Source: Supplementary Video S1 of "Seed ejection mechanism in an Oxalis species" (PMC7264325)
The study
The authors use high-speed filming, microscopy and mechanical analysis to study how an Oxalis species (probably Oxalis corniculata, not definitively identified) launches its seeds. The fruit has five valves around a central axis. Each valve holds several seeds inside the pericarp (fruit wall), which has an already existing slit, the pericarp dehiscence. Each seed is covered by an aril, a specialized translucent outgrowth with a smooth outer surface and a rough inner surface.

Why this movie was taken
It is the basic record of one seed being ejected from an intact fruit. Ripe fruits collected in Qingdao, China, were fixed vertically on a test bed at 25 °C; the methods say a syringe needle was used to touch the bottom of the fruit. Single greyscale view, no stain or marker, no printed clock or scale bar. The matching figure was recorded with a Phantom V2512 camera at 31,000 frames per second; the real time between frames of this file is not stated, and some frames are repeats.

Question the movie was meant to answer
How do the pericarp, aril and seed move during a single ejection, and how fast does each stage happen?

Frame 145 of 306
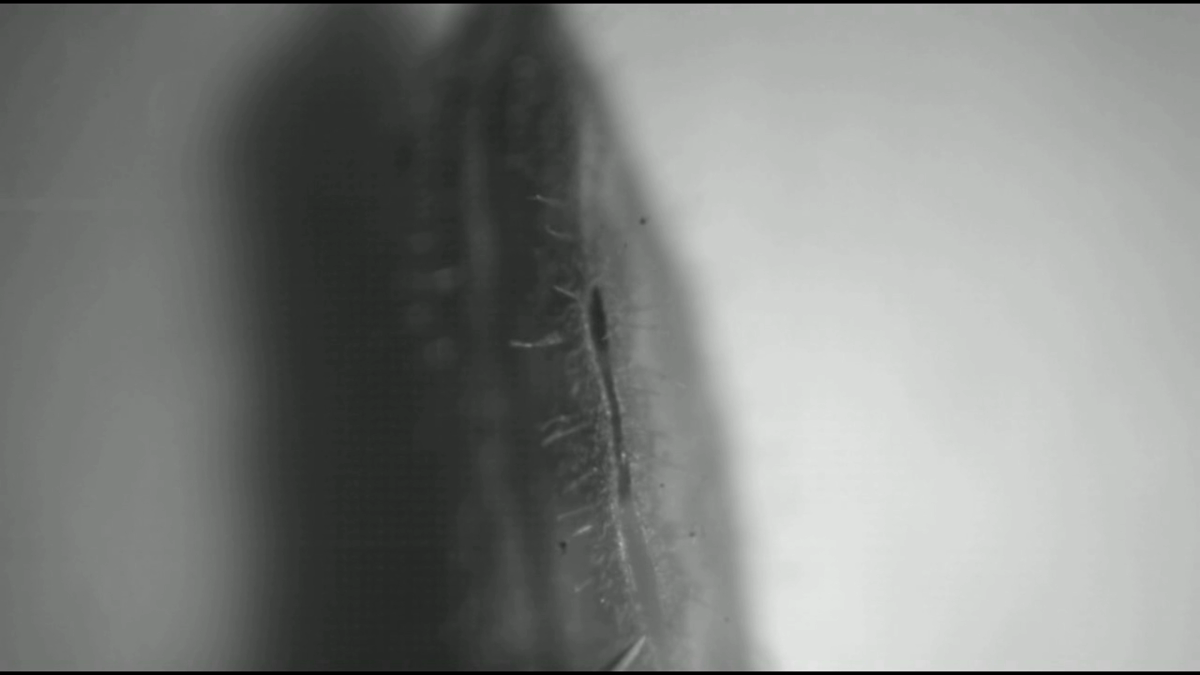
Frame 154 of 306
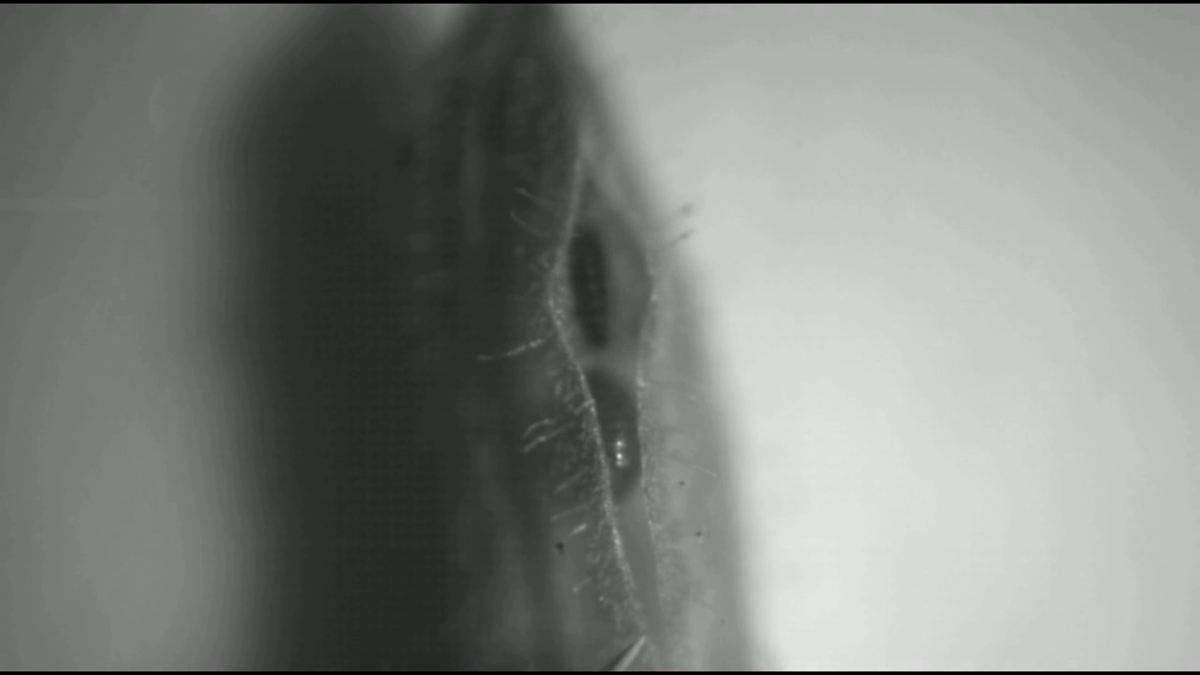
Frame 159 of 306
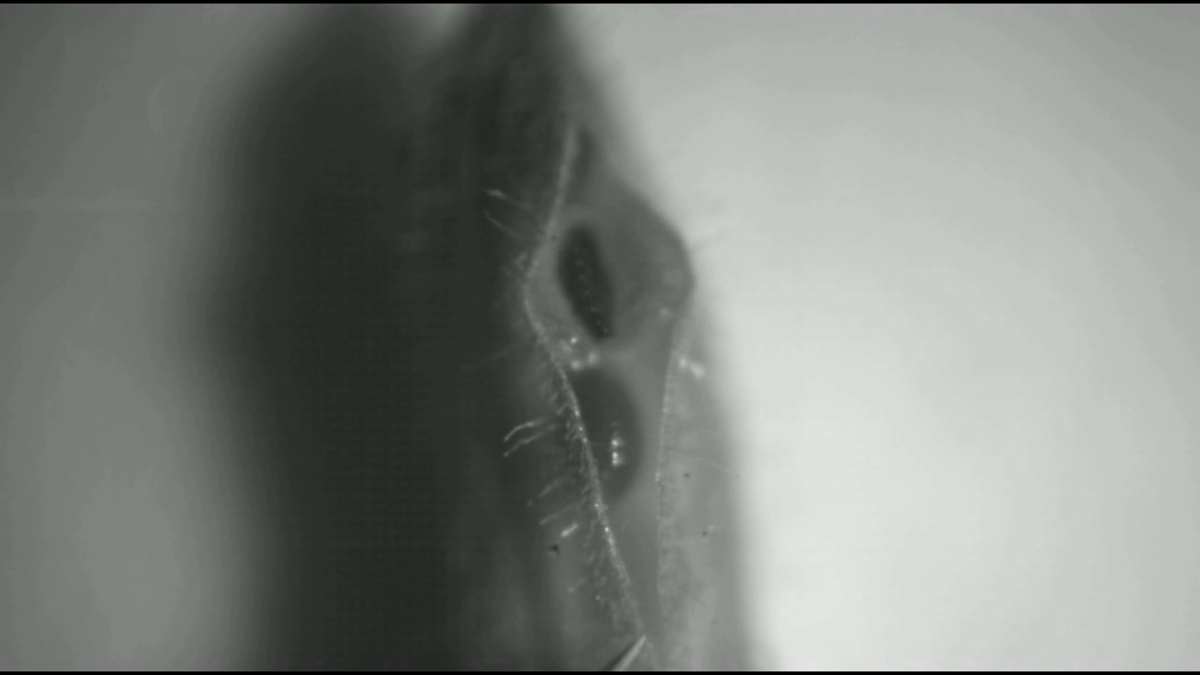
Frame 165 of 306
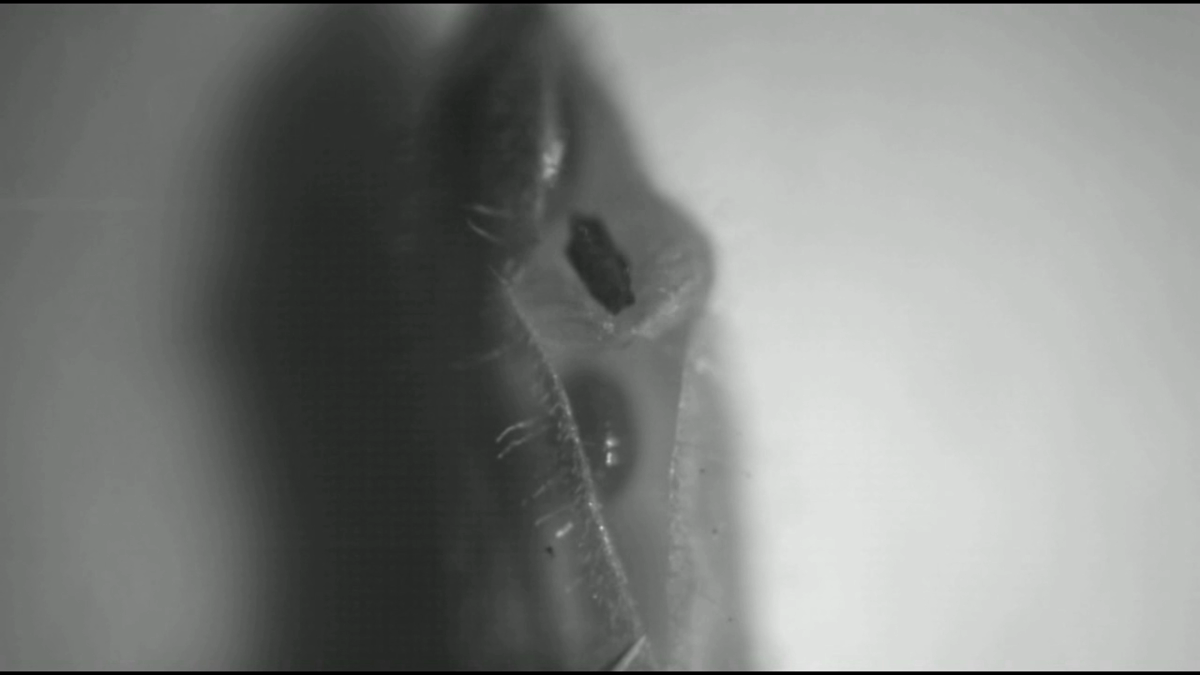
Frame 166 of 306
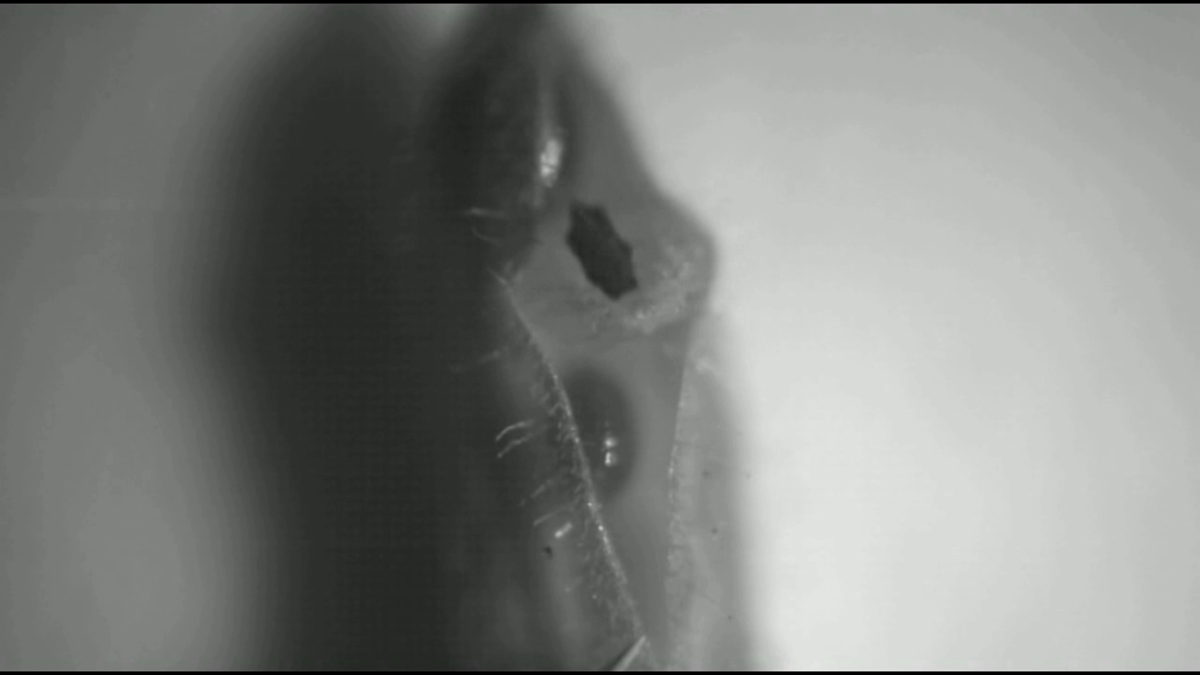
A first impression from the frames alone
The aril that fires is not the one nearest the probable needle, and a more basal neighbour stays loaded. The slit opens at the more tipward of two visible seed positions. The seed between it and the probable needle is uncovered and re-covered but does not visibly fire. The earlier notes say a companion film shows one valve firing from the sepal end toward the tip, so this shot departs from a strict base-to-tip order. It also shows that closeness to the probe does not alone decide which aril fires. Inference: ripeness or the failure threshold of each aril may outrank position, with the touch passing through the wall as a small strain that only the weakest aril answers. Caveats: the needle's identity is probable, it may have touched elsewhere earlier, and seeds below the view cannot be seen.

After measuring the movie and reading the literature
A lower seed had not yet fired
In one clip of a wood-sorrel fruit the upper of two visible seeds fires and the lower one does not before the clip ends a few thousandths of a second later, which fits the authors' own statement that the first seed to go is usually the second or third from the bottom.

What this film cannot test comes first: where the needle touched, how many seeds lie below the view, how ripe each aril was, and what the lower seed did later.

What is seen is real, once. Of two visible seeds, one fires (1 of 2 seeds, 1 event). The slit gapes over the upper site, then uncovers a dark, glinting lower seed. The upper aril turns inside out, and bright pixels there rise from 396 to 5,510. The lower seed keeps its outline and glint while uncovered. To the end of the clip its site never gapes again: the lip beside it moved 21 px in the firing but at most 4 px in sampled frames 225-305. Bright pixels over it do rise late, but the frames show the passing aril and a brighter wall. The aril hides part of the site around 208-219.

The step from there to "ripeness outranks position" is not supported. First, time. By the clock of Fig. 1b the clip ends 3-4 ms after the seed separates. The seed's speed on that clock and scale bar is about twice the printed 4.7 m/s, so the end may be as late as 7 ms. Either is shorter than all four intervals in Fig. 3d, 11-30 ms, and than the mean of 27.11 +/- 25.48 ms from 23 samples. With exponential waits (inference), silence this long is expected 77-87% of the time. "Stays loaded" means "not yet fired".

Second, direction. Each seed's trigger hook lies at its basal end, so a firing seed should reach the one nearer the tip, not the basal neighbour (inference). In S3, 5 of 5 firings move toward the tip. S3 also starts low on its fruit, which S1 cannot be compared with because its base is out of view.

Third, the authors report that the first seed is "usually the second or third seed from the bottom". If this neighbour is more basal, as orientation implies, S1 agrees with their account.

The needle argument is weak. The pointed object is still to 0.3 px while the wall beside it moves 8-9 px; it may be a sepal tip. No touch is recorded before onset.

All four figures and the supplement text were read. What remains new is a small note: the neighbour in Fig. 1b is still unfired when the clip ends. Ripeness may matter, but nothing here measures it. Filming single valves for 200 ms after a known touch would test it.

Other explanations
1. Ripeness or weakest aril outranks position. For: the neighbour was uncovered and shaken without firing. Against: no ripeness measure, 1 event, 3-7 ms follow-up. Not excluded as a contributor; ~0.08 as the needed cause.
2. Neighbour defective. For: silence only. Against: smooth, dark, glinting aril, though looks do not prove it could fire. ~0.05.
3. Needle touched the fired site directly or earlier. For: only touching the protrusion fires a bare seed. Against: Methods say fruit bottom; no wall motion before onset. ~0.05 as contradicting the best reading.
4. The pointed object is a sepal tip. For: pointed sepals at the fruit base in Fig. 3d. Against: a needle was used. ~0.3 for identity; it would void 'nearest the probe', and is compatible with the best reading.
5. Artefact: repeated frames exist and drift is at most 0.3 px; neither creates the event. Rejected.

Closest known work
PMC7264325 (opened, source): same event and same general statement. What is left as new: only the note that the neighbour in Fig. 1b stays unfired to the clip end. PMC5167701 (opened, word search): aril review, no match for Oxalis, ballistic or explosive. PMC4930488 and PMC11648854 (abstracts only): explosive Cardamine fruit and squirting cucumber, different machinery. Five searches found no other Oxalis ejection-order paper; older non-open literature not reached.

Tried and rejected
The pointed object as a moving trigger: it does not move. Row-wise slit darkness and gap width over the neighbour: hairs, edges and the passing aril dominate, so neither discriminates. A third, tipward seed: the glint near x 550, y 160 could be wall or seed, no claim. Unfired seeds below the first site in S3: resolution too low.

